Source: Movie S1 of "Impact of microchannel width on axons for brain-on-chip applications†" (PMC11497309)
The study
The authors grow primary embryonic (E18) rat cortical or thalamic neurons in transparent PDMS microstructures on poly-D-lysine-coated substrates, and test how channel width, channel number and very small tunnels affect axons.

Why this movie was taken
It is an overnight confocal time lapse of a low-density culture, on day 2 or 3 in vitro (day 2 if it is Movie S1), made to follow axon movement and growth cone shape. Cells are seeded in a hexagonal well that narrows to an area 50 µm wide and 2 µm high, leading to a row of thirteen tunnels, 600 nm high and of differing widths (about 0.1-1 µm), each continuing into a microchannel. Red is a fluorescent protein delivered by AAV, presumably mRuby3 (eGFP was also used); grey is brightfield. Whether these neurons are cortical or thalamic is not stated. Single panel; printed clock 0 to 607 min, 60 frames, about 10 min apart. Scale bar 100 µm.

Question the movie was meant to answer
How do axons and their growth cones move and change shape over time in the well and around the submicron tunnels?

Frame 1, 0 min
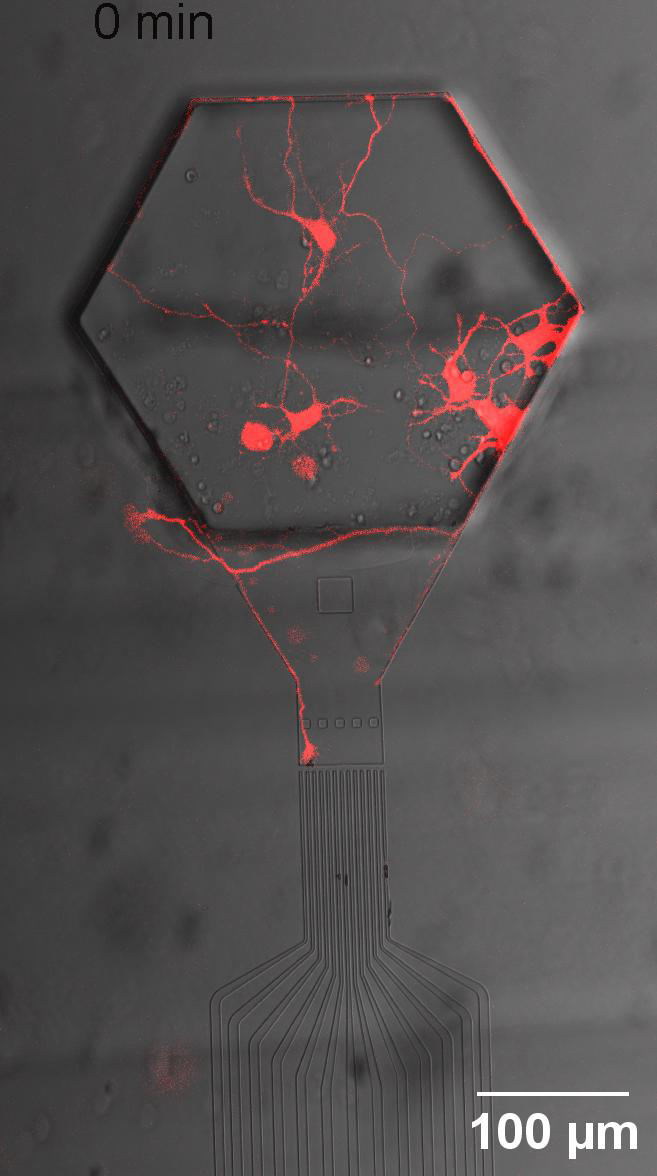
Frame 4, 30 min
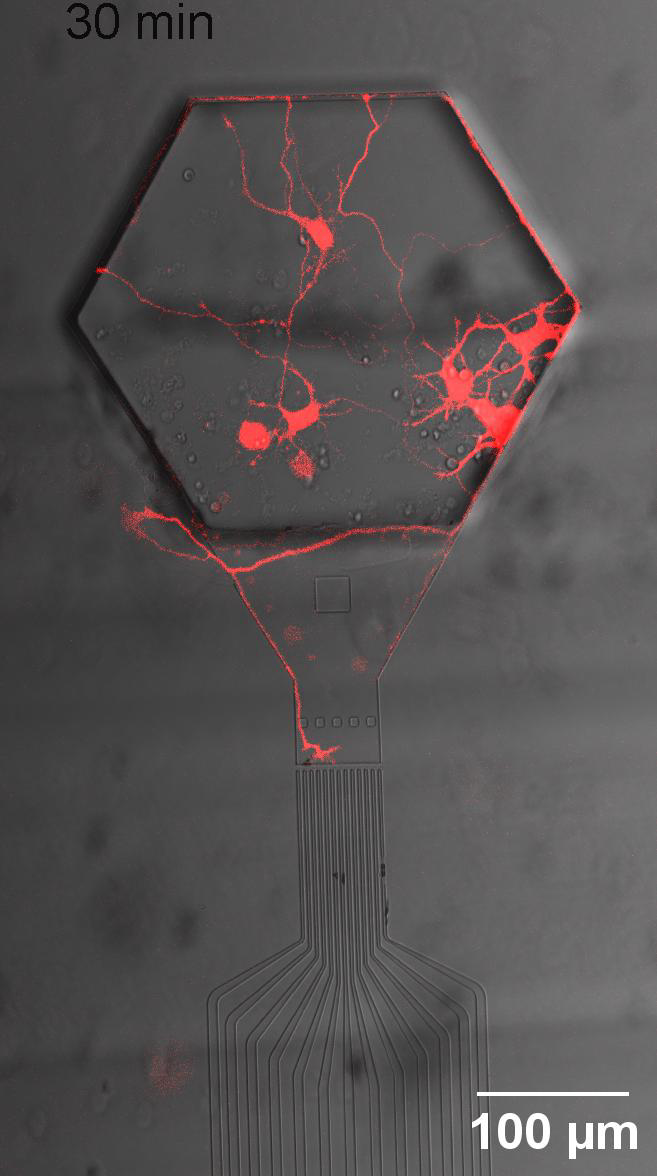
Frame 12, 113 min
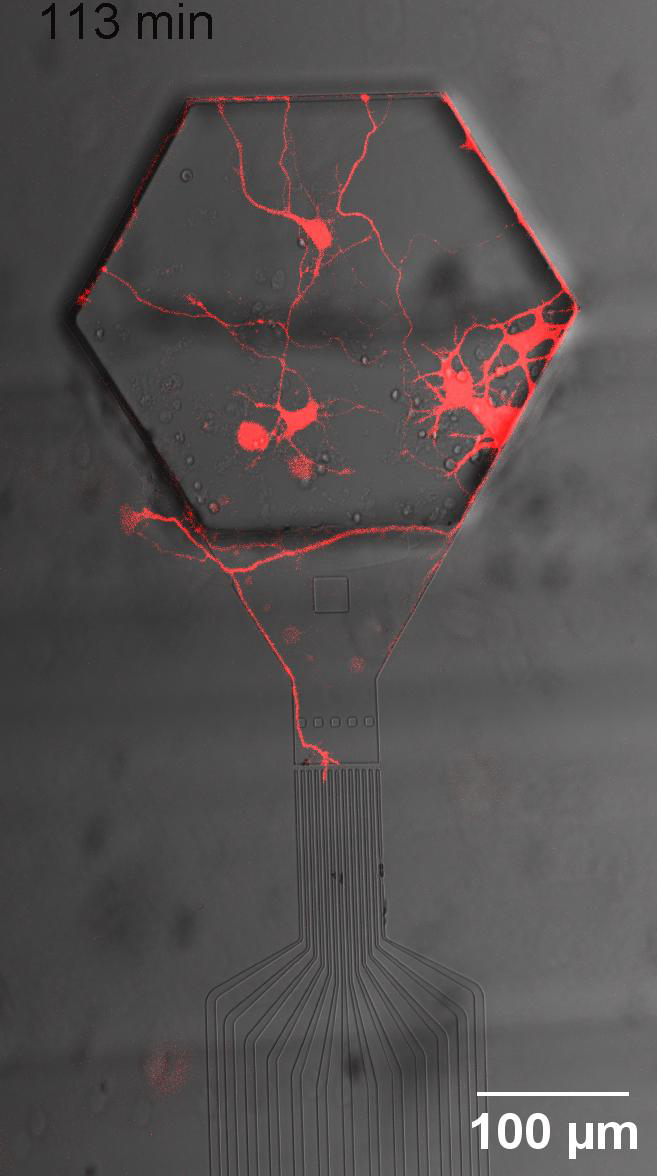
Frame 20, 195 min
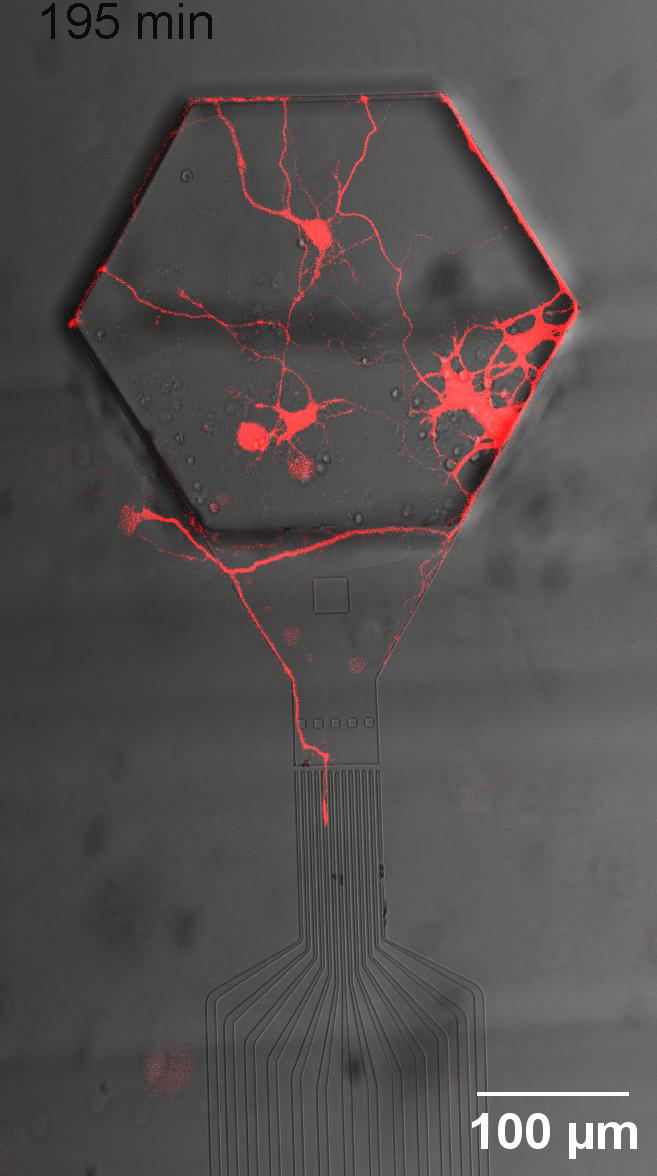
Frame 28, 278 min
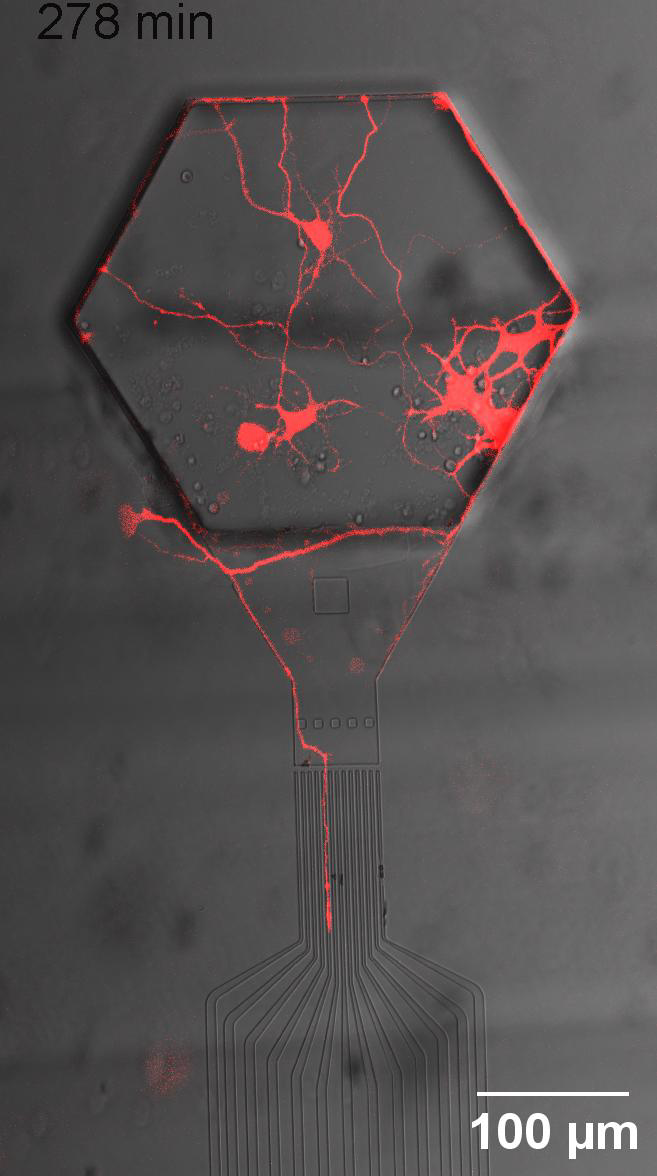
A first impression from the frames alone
A faint, pre-existing thread is filled along its own path by an advancing bright front. Frames: a very faint dotted thread with the same arched route toward the upper-right wall can be made out from the first frames and intermittently for hours. Between about 463 and 515 min a brighter segment with a bright tip advances along that route to the wall, very roughly 50-75 µm/h by eye from the scale bar. The formerly faint path is then continuous and thicker, and it thins again near the wall by 607 min. The notes treated this as new outgrowth followed by consolidation. Established knowledge: growth-cone-like actin waves travel along neurites of young cultured neurons, widening the shaft. Inference: this may be such a wave, or a regrowing tip, using an existing thread as a rail, so neurite thickening here may be a travelling event rather than gradual maturation. A new process following another cell's weakly labelled neurite would look similar.

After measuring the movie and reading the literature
A faint nerve branch brightens along its path
One hair-thin side branch of a young neuron, visible from the start of the movie, became five to six times brighter along its old route late in the night, with bright blobs appearing on it; whether a front swept along it could not be shown.

The front itself first: it did not pass. If a bright front had swept the branch at the speed read by eye, about 1.2 um/min, places further out should brighten later. In eleven bins along the path they do not, in any of nine onset measures (Spearman 0.04 to 0.51, none significant). Synthetic fronts with this movie's noise at that speed were detected in 97 % of runs, so the failure counts; a front above about 4 um/min would usually be missed.

What is solid concerns one branch of one neuron. The side process that seems to grow towards the right wall late in the movie was already there. Its arched route carries red signal from the first frame, mean 51 against 2-6 on clean neighbouring paths. The reader's own refutation, no signal before frame 44, is therefore not met. Late in the night it becomes five to six times brighter, while red in the whole image rises 1.55 times. The route shifts by about 0.2 um on average. Most of the gain lasts to the end, about 90 minutes; near the wall it falls. No widening was measurable.

Bright blobs appear on it in frames 46, 49 (two), 53 and 54. Seen in sequence they look like one tip reaching the wall, but linking them across ten-minute frames is an assumption. On another thread a blob passes in frames 26-27 and the signal drops again, although that thread also ends brighter. A third thread brightens gradually without order. The full event recurs in neither of the other two movies.

The cause is untested. The label reports amount of material, not actin. Actin waves, which raise cytoplasmic volume in and behind them, could leave such blobs and filling, and I prefer a filled existing branch with wave-like packets, at about 0.42. Against it stand the missing order, the lack of a marker, and published widening that decays. A second neurite using the thread as a rail should add its signal to the parent neurite; upstream there is no net gain, downstream about a quarter of the branch's gain. That weakens this rival without removing it. Uniform filling without waves also fits.

The source paper uses the movie for tunnel entry only; Fig. 6 crops this region out and Figs S13-S14 are static. The nearest opened paper is Winans 2016; Flynn 2009 was unavailable. What remains is a modest case and a caution: apparent late outgrowth can be brightening of a thread already in place.

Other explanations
1. Follower growth cone on the thread as a rail: 0.25. For: blob with a tip, lasting signal; a process of the bright cluster touches the parent neurite below the branch from about frame 37; the downstream part does gain about 64. Against: that is about a quarter of the branch gain; upstream no net gain; two blobs at once; a steady front at growth-cone speed (1.2-1.7 um/min) should have been detected and was not. Compressed display images cannot exclude a very thin follower.
2. Near-uniform filling or calibre growth without waves: 0.16. For: onsets within frames 48-50, no order; wavy thread and s003 brighten gradually. Against: discrete blobs.
3. Own tip regrowing on a remnant: 0.12. For: thread dims first (68 to 45), distal loss at the end. Against: signal continuous to near the wall beforehand; no ordered front.
4. Focus, expression or display: 0.05. For: whole-image red rises. Against: smooth 1.55x only, change local, no stage jump before frame 54.

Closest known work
Nearest opened: PMC4805541 (Winans 2016, passages). Same: moving packets, cytoplasmic volume raised in and behind the wave, width gain outlasting it. Different: there actin is marked, waves run 2-3 um/min and the gain decays; here no marker, no ordered front, one branch, signal kept about 90 min. Left as new: only the lasting several-fold filling of one pre-existing faint branch.
PMC5741660 (passages): waves 2-3 um/min, also on poly-D-lysine, said not to boost outgrowth.
PMC5372798 (passages): waves in hippocampal and, as background, cortical neurons; material concentrated when passing to narrow segments.
PMC12457675 (passages): E18 rat cortical, faster local actin events (about 21 um/min), not comparable.
PMC6168249 (abstract only): actin blobs at 1 um/min prefigure dendrite branch sites.
Flynn 2009, PMC2845293 (not available; title seen): waves promote neurite branching; may hold a closer case.

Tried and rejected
Ordered-front test: failed in all nine onset measures, with power shown on synthetic fronts at 1.2-2.5 um/min. My earlier statement that a front of 1.2 um/min is established is withdrawn. Transverse width: no increase. Following a packet down the parent neurite: not resolved. Expression or focus as the whole cause: rejected. Shifted control path (10,-45) overlapped other structures. Wavy thread as a repeat of the front: no order. Cannot be run here: LifeAct with fill, faster frames, two-colour sparse label, raw unscaled data.

